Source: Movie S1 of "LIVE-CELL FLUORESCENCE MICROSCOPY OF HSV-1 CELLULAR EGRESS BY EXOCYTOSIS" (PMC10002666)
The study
The authors build HSV-1 strains carrying fluorescent tags and film infected cells of several types to study how virus particles leave the cell.

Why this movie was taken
It follows a live Vero cell (African green monkey kidney epithelial line) infected with HSV-1 IH02, filmed at 6-7 h post-infection by TIRF microscopy, which shows mainly fluorescence near the adherent cell surface. Green is gM-pHluorin, a viral envelope glycoprotein fused to a pH-sensitive GFP: dim in acidic compartments, bright at the neutral pH outside the cell. Magenta is mRFP-VP26, a viral capsid tag that is not pH-sensitive. Single two-colour panel; no clock is printed. The paper gives 4 min 1 s of imaging for this sequence; about 448 distinct frames would be roughly 0.5 s apart (calculated, not stated). Scale bar 10 µm.

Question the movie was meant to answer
Where and how do green and magenta signals appear, move or change near the cell surface over time?

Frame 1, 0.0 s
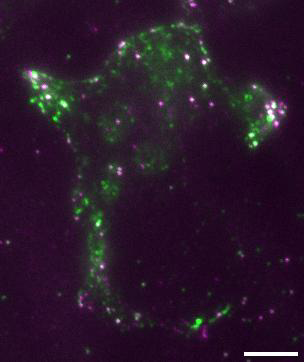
This Vero cell is turning its secretory machinery over to making and exporting HSV-1. From other work, new capsids, tagged here by mRFP-VP26, assemble in the nucleus, cross into the cytoplasm and bud into trans-Golgi or endosomal membranes carrying glycoproteins such as gM. The finished virion then sits inside a transport vesicle, which motors carry along microtubules to the plasma membrane for fusion. gM-pHluorin is quenched while the vesicle lumen is acidic and should brighten abruptly when fusion opens it to neutral medium, so a capsid that suddenly gains gM signal would mark virion release.

At 6–7 h, export is probably already under way. Puncta carrying both markers cluster at the tips of two protrusions and dot the cell margin, as expected of virions exposed at the surface, although a single frame cannot show when they arrived. Capsid-dominated puncta beneath the cell body could be virions in acidic vesicles or unenveloped capsids. gM-rich puncta lacking capsid signal, abundant in the left protrusion and the long lower process, may be gM-bearing vesicles, surface patches or capsid-free light particles. Scattered puncta beyond the cell edge are probably particles stuck to the glass, either released progeny or leftover inoculum.

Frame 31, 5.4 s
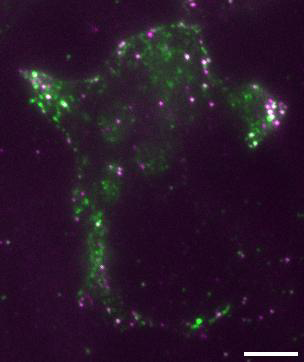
The infected cell is moving capsid-bearing cargo along its periphery, while most other puncta, including the cluster at the right protrusion's tip, stay put. Along the upper margin, a VP26-rich particle runs about 3 µm leftward between 2.7 and 5.4 s, starting near 2 µm/s and then slowing almost to a halt. On the right margin, another separates from a stationary dual-marker punctum at about 1.8 s and creeps roughly 2 µm toward the right protrusion, at about 0.5 µm/s.

These directed paths and the faster speed suggest microtubule motors, with the slowing perhaps reflecting capture near the membrane. Neither traveller gains an obvious gM-pHluorin signal, so I see no sign of fusion. They could be virions in acidic vesicles or unenveloped capsids, which can also recruit motors.

At the left protrusion's tip, capsid signal fades around 3.6 s while gM-bearing puncta remain. The capsid probably moved away or left the TIRF field, but release is not shown.

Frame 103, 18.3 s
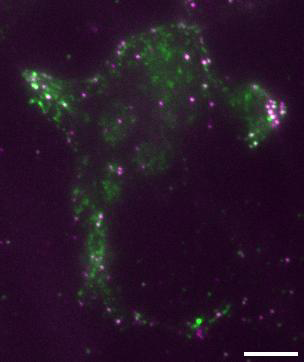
The left protrusion now gives a first candidate virion release amid continuing capsid traffic. mRFP-VP26 signal builds among the tip's gM puncta from about 7 s and peaks near 11–12 s. At 13.5 s, just behind the extreme tip and where capsid signal had already gathered, gM-pHluorin rises about threefold within half a second while VP26 rises much less. Both markers are still there at 18.3 s. An acidic virion-carrying vesicle opening at the surface would do this, although in such a crowd a gM vesicle could have opened beside a passing capsid. The rest of this capsid wave has left by 18.3 s, so most of the visit was traffic.

Deeper in the protrusion, a spot beside a capsid doubles its gM at 6.5 s without gaining VP26, then persists. In the related pseudorabies virus, such lasting capsid-free puncta are read as light particles, because gM from glycoprotein vesicles disperses rapidly (PMC4959669).

Elsewhere, a VP26 punctum flashes up under the upper cell body at 14.0 s and is gone by 16.2 s. Others become prominent by 18.3 s at the left protrusion's base and in the lower process, and the upper-margin traveller has faded. Without a coupled gM rise, these look like transport or vertical movement. Much of the right tip's dual-marker cluster stays in place, consistent with retained surface virions.

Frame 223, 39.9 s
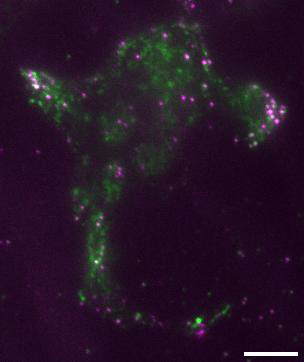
The infected cell keeps feeding capsids toward its adherent surface, and one site in the lower process now looks like a candidate virion release. A faint dual-marker punctum is discernible there before it brightens abruptly at about 27–28 s, roughly fourfold in gM-pHluorin but less than threefold in mRFP-VP26, then stays put through 39.9 s. Fusion of an acidic virion-carrying vesicle, with the virion retained outside, would explain the larger gM gain and the persistence, but because VP26 brightens too, movement deeper into the TIRF layer could contribute. At the foot of the same process, a gM spot without obvious capsid lights up at 38 s, perhaps a light particle or gM vesicle being exocytosed.

Other arrivals remain more VP26-dominated. One under the upper cell body flashes up at 21.6 s, nearly disappears by 24 s and sits fixed from about 28 s, as if it touched the surface before being captured. Another appears beside a stationary neighbour by 39.9 s. At the right protrusion, new capsid puncta extend the cluster along its flanks after about 29 s, suggesting traffic feeds this site, though not that each particle is released.

Capsid signal also returns to the left tip and is still there at 39.9 s, longer than the last visit, perhaps because some capsids are now captured.

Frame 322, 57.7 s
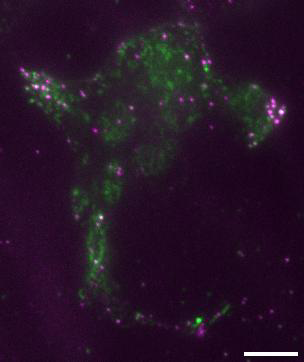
The infected cell now presents two more candidate releases, neither decisive. Under the central cell body, a faint punctum brightens within about half a second near 41.5 s, by the same four- to fivefold in gM-pHluorin and VP26, then holds its position through 57.7 s while both dim. Fusion alone should raise only gM, so the matched gain fits a particle dropping into the TIRF field at least as well, although one that touched down and fused at once would look similar. At the top of the lower process, a VP26 punctum that had settled there earlier brightens in both markers at 52.8 s, gM only slightly more than VP26, and persists.

By contrast, a VP26 punctum that appears left of the central body by 45.8 s shifts about 1.7 µm after 51.8 s without clear gM gain, so it is probably still in transport. On the right margin, a gM spot brightens in two steps at 51.2 and 52.8 s beside two stationary capsids, without obvious capsid of its own. It stays punctate, so a light particle being exocytosed is likelier than a vesicle whose gM spreads away.

Capsids remain in the left tip but rearrange, so they are retained without all being anchored. The right cluster loses a flank punctum, so not every arrival there stays.

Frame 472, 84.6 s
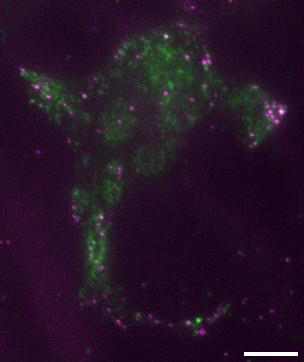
The infected cell now gives the clearest release signature so far, at the base of the left protrusion. Two VP26 particles overlap there at 57.7 s, one already settled and one newly arrived, and lie still by 59.8 s. At 65.2 s gM-pHluorin more than doubles within half a second while VP26 barely changes; about a second later both rise again. The first step is what neutralisation of a docked acidic vesicle should produce, and movement deeper into the TIRF field would not. The second may be the virion settling closer to the glass or its neighbour adding signal. The brief rest beforehand resembles the roughly 9 s pause before exocytosis in pseudorabies virus (PMC4256261).

By 84.6 s the gM signal there has fallen by more than half and VP26 by nearly half, with the capsid in place. No gM spreads visibly outward, and immobile particles off the cell also lose gM over tens of seconds, so bleaching may explain much of this decline.

A VP26 punctum under the upper cell body behaves similarly: already settled at 57.7 s, it gains gM about threefold at 71.2 s, VP26 less than twofold, and stays dual-positive. It seems to have waited near the membrane before fusing.

The right-margin gM spot fades slowly beside its persisting capsids. The left tip loses several capsids, so many there remain mobile, while the right cluster persists.

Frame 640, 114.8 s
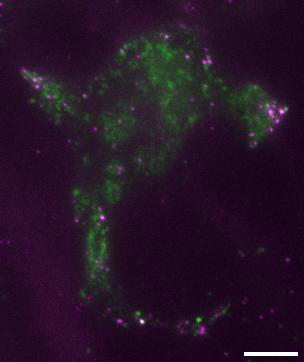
The infected cell produces candidate releases at opposite ends, in the right protrusion and in the thin lower process. In the right cluster, a VP26 punctum in place beforehand becomes gM-pHluorin bright at 86.3–86.8 s, about a fourfold gain with much less change in VP26, and stays visible to about 110 s. That disproportion fits fusion of a docked acidic vesicle better than descent into the TIRF field. At this protrusion's extreme tip, a gM spot lights up at about 110–111 s beside a capsid without added VP26, perhaps a light particle.

In the thin lower process, a faint VP26 punctum present from about 105 s becomes intensely dual-positive at 112.1 s, gM rising over fivefold and VP26 about threefold. Fusion could explain the larger gM gain, but VP26 brightens too, so movement toward the glass probably contributes. A neighbouring gM spot, lit by 97 s without obvious capsid, may be a gM vesicle or light particle.

At the left protrusion's base, the earlier release candidate's capsid stays fixed, supporting a virion held at the surface. The left tip takes in another wave of capsids, strongest around 99.7–104.8 s and reduced by 114.8 s, without matching gM flashes, so probably mostly traffic.

Beyond the cell edge, a gM-bearing particle without clear capsid lands at about 89 s and then dims in place. Its cell of origin is unknown.

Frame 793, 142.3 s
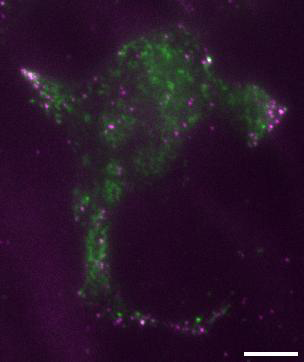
The infected cell now gives a strong candidate release on its right margin, beside the paired capsids that have sat there since before 57.7 s. At 136 s gM-pHluorin roughly doubles at one spot where VP26 was already present and barely changes. Between 141 and 142.3 s it turns intensely gM bright, and VP26 now doubles as well. Neutralisation of a docked acidic vesicle by fusion fits the first, gM-led step; the second could be the virion moving closer to the glass, or another vesicle arriving.

The left tip may now be releasing virions too. Another capsid wave peaks there around 119–124 s, largely VP26-dominated, but by 136.4 s a site near the extreme tip is intensely dual-positive, and its signal is weaker and more elongated by 142.3 s. Fusion is plausible; crowded particles could also contribute.

In the lower process, the earlier candidate stays fixed as its gM dims faster than its VP26, supporting virion retention. gM spots without obvious capsid also appear and persist: at the right cluster at 126.7 s, in the thin lower process at 139 s and beside the upper lower process at 141 s. In pseudorabies virus, such lasting capsid-free puncta are read as light particles (PMC4959669). VP26-dominated arrivals under the cell body, without clear gM gain, still look like traffic.

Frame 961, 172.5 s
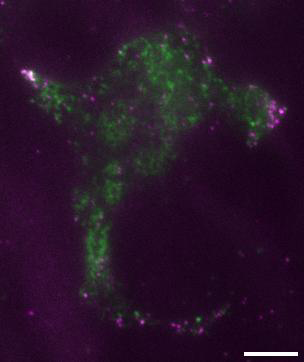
The infected cell still holds its right-margin candidate virion, but the signal does not settle into a simple release sequence. The intense gM-pHluorin beside the paired capsids lasts through 147.4 s, then falls to about a third by 167 s while VP26 falls by about half; both partly recover by 172.5 s. The shared dip and recovery suggest the particle shifts within the TIRF layer. gM ends lower than VP26, as bleaching or loss of vesicle gM would give, so fusion and virion retention remain likely.

The left tip increasingly looks like a preferred release site. It turns intensely dual-positive from about 149 s through 157.4 s, becomes more VP26-dominated by 167.5 s, then brightens in gM again, slightly behind the extreme tip, by 172.5 s. Successive fusions could explain this, although crowded particles moving within the TIRF field could contribute. In the right protrusion, a gM spot with little VP26 appears abruptly at 169.3 s.

Beside the upper lower process, a gM spot flares at 142.9 s just as a VP26 particle passes within about half a micrometre; the capsid is gone by 145 s, and the gM spot fades by 162.5 s, so it is probably capsid-free. At the left protrusion's base, a VP26 particle lies on the retained capsid by 154 s, then shifts over 1 µm toward the cell body without gM gain, fitting continued transport.

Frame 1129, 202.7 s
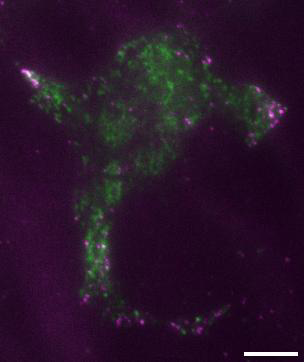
The infected cell is now delivering capsids into the lower process, and probably releasing virions there and at the right tip. In the right protrusion's VP26 cluster, gM-pHluorin jumps at 188.7 s, about threefold, at a place where capsid signal was already strong and hardly changes, and it remains visible at 202.7 s. This gM-led gain fits fusion of a docked acidic vesicle, although a capsid-free particle opening beside the crowded capsids could look similar.

In the lower process, a dual-marker punctum appears in the shaft by 177.6 s, shifts about 1 µm, then stays nearly fixed from 182.6 s. Its gM signal fluctuates, and VP26 fluctuates with it, so fusion followed by retention competes with movement within the TIRF field or a second particle arriving. By 202.7 s a VP26-rich punctum lies beside it. More VP26 collects farther down the shaft, with a dual-positive spot by 192.7 s. Other VP26-dominated puncta come and go, so delivery clearly outpaces the recognisable gM flashes.

The left tip stays intensely dual-positive, supporting virion accumulation at a favoured site, though crowding hides individual fusions. The right protrusion gains VP26 along its upper margin. A punctum newly visible under the lower right cell body at 202.7 s is VP26-dominated without clear gM gain over its surroundings, so it looks like delivery, not release.

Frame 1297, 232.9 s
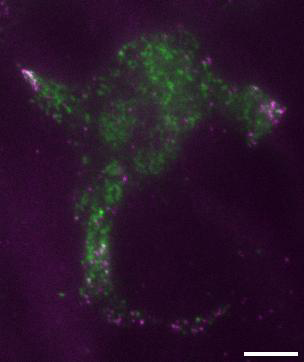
The infected cell keeps its favoured exit sites loaded while capsids pass through elsewhere. The left tip stays intensely dual-positive, and the fixed punctum in the lower process keeps both markers while its VP26-rich neighbour comes and goes, fitting a retained virion beside a mobile capsid.

The VP26 punctum under the lower right cell body lingers through about 213 s and has faded by 217.8 s without gaining gM, so it was probably cargo that came near the membrane and left. At 227.9 s a dual-marker flash near the same place lasts no more than about a second. A vesicle bobbing in the TIRF layer explains this better than a virion held at the surface.

Two further VP26 puncta report delivery without release. One left of the cell body appears by 212.8 s and fades after 222.8 s; another, where the body meets the lower process, brightens by 227.9 s and lingers. Neither gains clear gM, so either could be a virion in an acidic vesicle or an unenveloped capsid.

A gM spot without obvious capsid lights up atop the lower process at 232.9 s, possibly light-particle or gM-vesicle exocytosis. Another appears outside the cell at about 211 s, then dims in place, probably a light particle or membrane fragment landing on the glass.

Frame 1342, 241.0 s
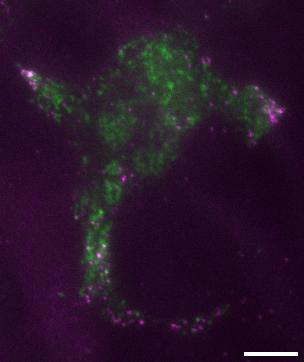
The infected cell ends the recording still delivering capsids, with one more possible virion release caught only at its start. In the lower process, a VP26-rich punctum appears beside the long-fixed dual-marker particle by 238.3 s, holds nearly still and is brighter by 241.0 s with some gM-pHluorin signal. A docked vesicle beginning to fuse is possible, but VP26 rises too, so descent into the TIRF layer remains open.

Farther down the shaft, a dual-positive punctum steady through 236.9 s largely disappears by 238.3 s. Dual signal therefore does not guarantee lasting attachment; this particle may have detached, or been an internal vesicle leaving the TIRF layer. The gM spot atop the process persists for several seconds before weakening, more slowly than a brief exocytic flash.

A second VP26 punctum joins the lingering one at the process's origin by 234.4 s, and another reaches the right protrusion's neck by 239.7 s, both without clear gM gain. The left tip stays intensely dual-positive, consistent with accumulated virions.

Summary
HSV-1 capsids probably leave this cell as enveloped virions inside acidic vesicles. Motors bring the vesicles to the plasma membrane, and fusion should unquench gM-pHluorin. At the start, the cell already held dual-marker puncta at both protrusions and along its margin. VP26 particles travelled peripherally by 5.4 s, one near 2 µm/s, and capsids visited the left tip in waves (about 12, 100 and 120 s). gM jumped, more than VP26 did, where capsids were already present: in the left tip (13.5 s), at the left protrusion's base (65.2 s), under the upper body (71.2 s), in the right tip (86.3 and 188.7 s) and at the right margin (136 s, then both markers by 142 s). Elsewhere, as under the central body (41.5 s), both markers rose together. The gM spots stayed punctate and dimmed over tens of seconds without a visible spreading halo. The left tip turned intensely dual-positive from about 149 s and mostly remained so, while capsids kept entering the lower process until 241.0 s. Many other capsids came and went without gM gain.

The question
The movie answers this partly. Capsids and gM collect chiefly at the two protrusion tips, with further puncta at the margin, under the body and in the lower process. The strongest evidence for how release occurs is a sudden gM gain on a VP26 punctum already in place, clearest at the left protrusion's base (65.2 s), where gM more than doubled before VP26 changed. The right tip and right margin give similar gM-led steps, so release is not confined to the left tip. In several other candidates VP26 rose as much, so descent into the TIRF layer remains possible. The later gM decline does not establish dispersal of vesicle gM, because immobile off-cell particles fade too and VP26 often dims alongside. Neither lumenal pH nor membrane fusion was measured directly, and surface virions cannot be distinguished from docked particles by position alone.

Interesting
1. The two tips diverge. Capsid signal in the left tip falls until about 90 s, then nearly doubles by 200 s despite bleaching, while the right keeps a VP26-dominated cluster that declines steadily. The left narrows mostly before about 84 s, ahead of this refilling, so later delivery probably matters more than crowding by retraction. Confidence: moderate for the difference, low for the cause. Test: label microtubules and adhesions, and compare nocodazole-treated cells.

2. Right-tip puncta shift from dual-positive at 0.0 s to VP26-dominated by 39.9 s: their gM falls by more than half while VP26 falls by about a tenth. pHluorin bleaching is likely, since many off-cell particles dim too; re-acidification after uptake is an alternative. Bleaching could also contribute to gM decline at release candidates. Confidence: moderate. Test: vary illumination, then apply ammonium chloride and acidic washes.

3. Textured gM signal beneath the central and lower right body rises by about a third between 0.0 and 114.8 s, despite bleaching elsewhere, and continues to 241.0 s. The cell may be adding gM to its surface, or its underside may be settling closer to the glass. Confidence: low for either mechanism. Test: co-image an inert membrane dye and quench surface gM with acidic medium.

